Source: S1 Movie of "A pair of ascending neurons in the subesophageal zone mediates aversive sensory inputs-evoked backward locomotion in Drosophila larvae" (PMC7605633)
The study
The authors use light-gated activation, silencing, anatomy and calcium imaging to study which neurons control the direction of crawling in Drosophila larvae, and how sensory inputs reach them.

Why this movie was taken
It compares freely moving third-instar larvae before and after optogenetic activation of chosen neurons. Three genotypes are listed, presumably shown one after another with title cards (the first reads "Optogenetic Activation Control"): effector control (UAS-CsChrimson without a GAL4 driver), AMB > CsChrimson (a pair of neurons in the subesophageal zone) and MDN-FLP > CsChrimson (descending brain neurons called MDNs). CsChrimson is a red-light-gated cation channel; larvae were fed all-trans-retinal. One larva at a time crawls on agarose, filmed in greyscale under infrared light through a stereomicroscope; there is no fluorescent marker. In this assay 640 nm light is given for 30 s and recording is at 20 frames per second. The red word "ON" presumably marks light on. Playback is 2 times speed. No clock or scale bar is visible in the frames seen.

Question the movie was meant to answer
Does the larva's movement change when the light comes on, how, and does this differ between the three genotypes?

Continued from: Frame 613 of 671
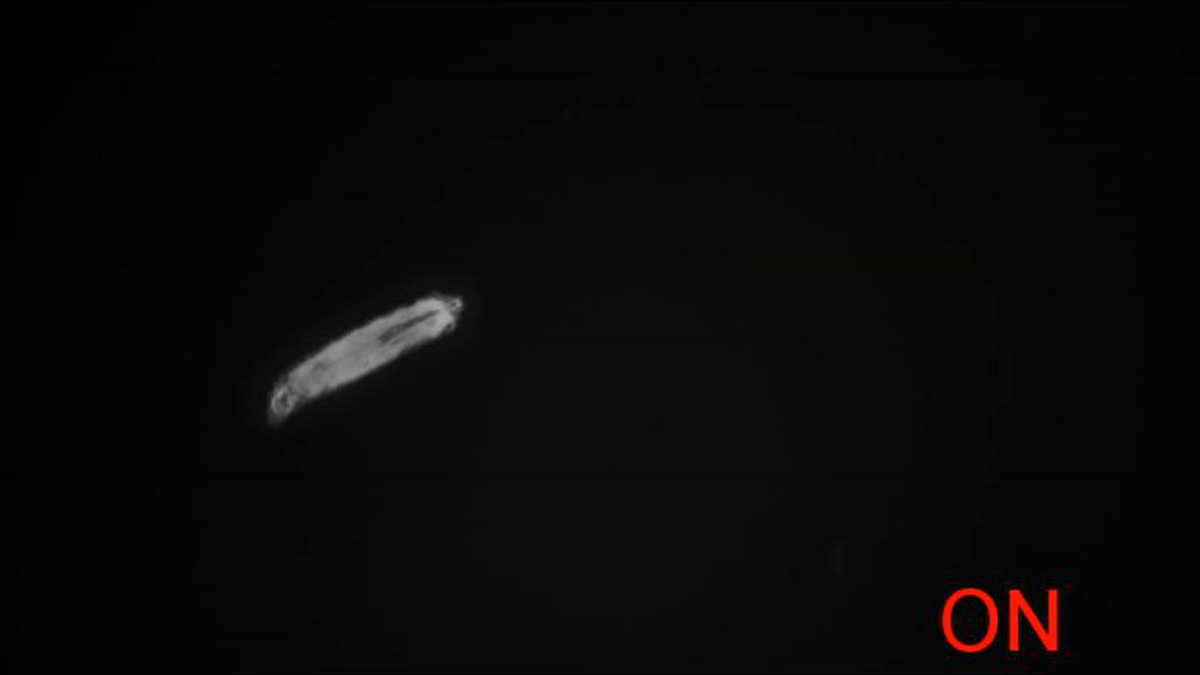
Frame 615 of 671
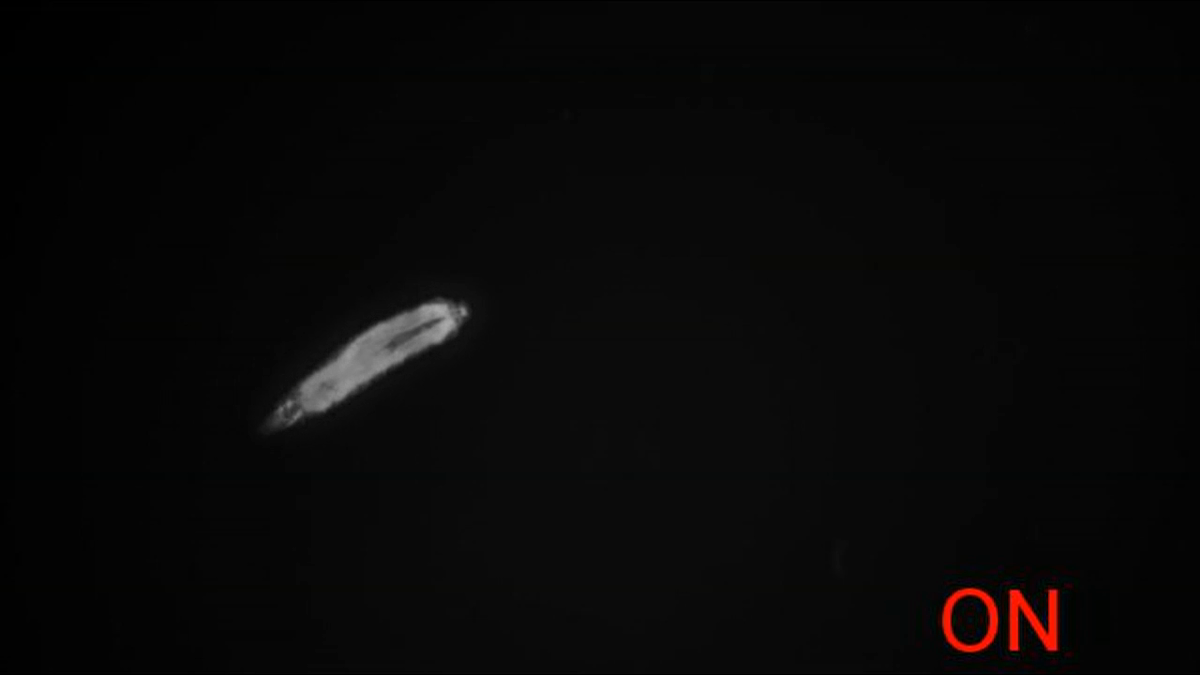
The MDN-driven larva releases its head bend, and its anterior segments stretch out again while the light stays on. The head straightens and reaches outward by about 6% of body length, whereas the bright trunk behind it keeps nearly the same length, so almost all the lengthening is at the front. Anterior longitudinal muscles on the inner side of the bend are probably relaxing. The spiracles shift mainly sideways with the rear, as the body realigns, and gain almost nothing along the axis, so no backward progress is visible here.

Head extension alone does not mean forward crawling has resumed, because that should begin with the tail moving up, which it does not. Behind the narrow front, the body is broader from its middle back, with a shoulder on one side. This could be a contraction that has passed rearward from the head, letting the front lengthen, but sideways bending could produce the same outline. Renewed tail retreat next would favour a backward wave.

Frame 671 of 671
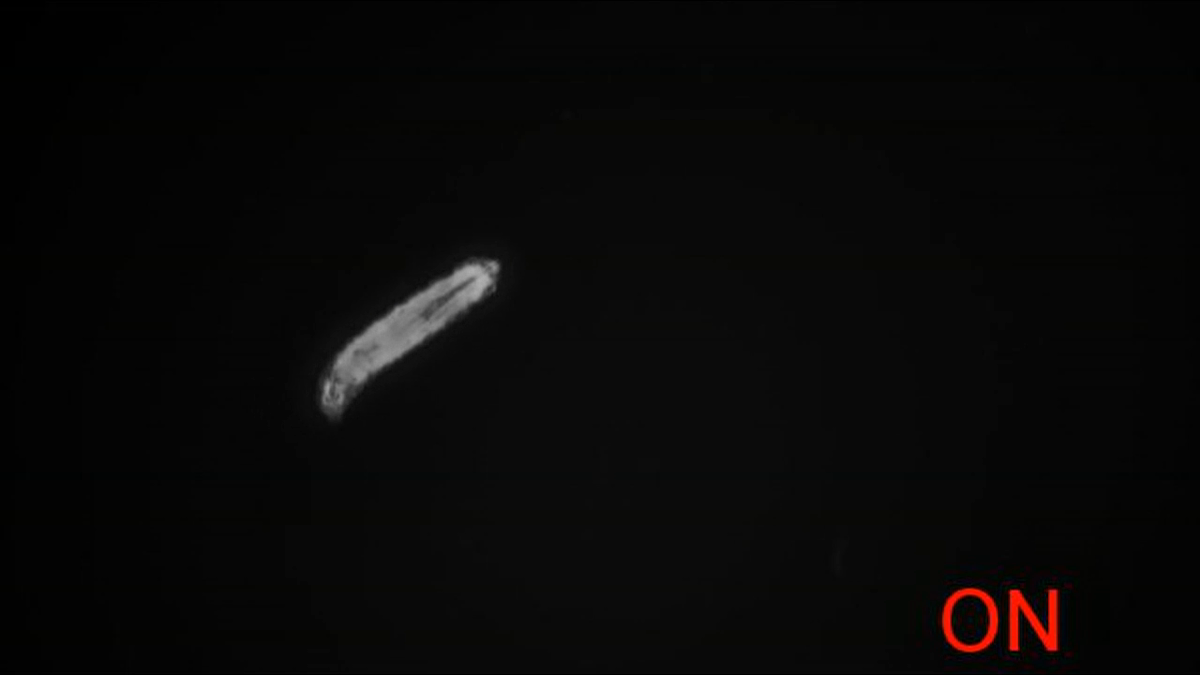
The MDN-driven larva now crawls backward in a repeating rhythm. The mid-body shoulder passes to the rear, the last segments bunch up and the spiracles edge toward the head; they then retreat while the front is stretched out. As they stop, the head pulls back and bends, and holds the bend for a while. The head then straightens, the tail edges in and retreats again, and the next head withdrawal begins before the tail has stopped. Head and tail each end about a fifth to a quarter of a body length back, so the whole body has moved. A contraction passing from head to tail explains this order better than simple bending.

MDN drive is probably holding the cord in its backward program, with forward waves suppressed. Head withdrawals have recurred about every 30 frames, more than twice the interval of this larva's forward strides; in other larvae backward waves also repeat at longer intervals than forward ones (PMC4637366). The head bends all go to the side it briefly bent toward before light, suggesting a left-right imbalance in anterior contraction that MDN drive did not create.

The longer, straighter retreat I had said was missing has now appeared: nearly 40% of body length in total, without the AMB larva's sharp fold. It is longer mainly because it lasts longer, since the AMB larva stepped back about as far per cycle and more often. Both reversed while the control did not, consistent with AMB acting through MDNs but not proving it. The effect of light off remains unseen.

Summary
Each body segment's muscles are driven by the ventral nerve cord, and descending neurons bias whether contraction waves run from tail to head (forward) or head to tail (backward). Times are frame numbers, because the exact conversion to seconds is unknown.

The control larva made three tail-first strides before light (frames 51–111) and four more after light came on (111–225). Each gained about a quarter of a body length; the interval between strides lengthened only mildly, from 20–24 to 24–30 frames. Red light did not reverse it.

The AMB > CsChrimson larva crawled forward with light off (267–323). Light came on by 327. It completed its stride (to 335), then retreated in three head-first cycles, close to a third of a body length in all, and folded sharply (397–411); by 443 it had opened the fold and realigned.

The MDN > CsChrimson larva also began forward, with about five short strides (493–551). At 553 its tail was still advancing under light, but by 561 it had abandoned that stride and the tail was retreating. By 671 it had backed nearly 40% of a body length, with head withdrawals about every 30 frames, each followed by a tail retreat while the clip lasted. MDN drive probably suppresses forward waves while promoting backward ones; AMB may recruit MDNs.

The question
Yes, crawling direction changes when light comes on, but only in the two genotypes expected to carry CsChrimson in driven neurons. The control kept striding forward (111–225). The AMB larva switched from forward (267–335) to repeated backward cycles and then turned (335–443). The MDN larva switched from forward (493–553) to repeated backward cycles (561–671).

The movie clearly shows this difference between the three animals. It answers the wider question only partly: there is one larva per genotype, there are no driver-only or retinal-free controls, and light-off is not shown. It cannot show that AMB acts through MDNs, or that the AMB–MDN differences are typical.

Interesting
1. The MDN larva halted a forward stride with its contraction still in the rear half; the contraction then seemed to pass back to the tail, with no head withdrawal first (553–561). The AMB larva finished its head extension before reversing (327–335). A wave may be interruptible, perhaps through Pair1 inhibition of A27h, and a reversal may begin mid-body. I am fairly sure of the halt and unsure of the mechanism; the two lights also came at different stride phases. Light could be triggered at set phases, with and without Pair1 silenced, while imaging A27h.

2. After the reversals the order was head withdrawal, then bunching or a pause at the rear, then tail retreat (335–401, 575–671), and these cycles were slower than the same larvae's forward strides: about 23 against 15 frames with AMB, about 30 against 12–13 with MDN. Backward waves also repeat more slowly than forward ones in other larvae (PMC4637366), but an earlier MDN study found no significant change in wave rate (PMC6097840). I am confident of the order and moderately of the slowing. Counting cycles in many larvae, with segment tracking, would test it.

3. Bending accompanied retreat: a sharp fold with AMB (397–411), and repeated smaller head bends to one side with MDN (575–671). The AMB fold resembles the end of a touch-evoked retreat in one control larva of the same study, so AMB might engage an escape sequence that includes the turn. The MDN larva already bent to the same side before light (511–523), so its bends may be individual bias. My confidence is low. Many larvae could be scored, AMB driven with MDNs silenced, and single-sided expression compared.

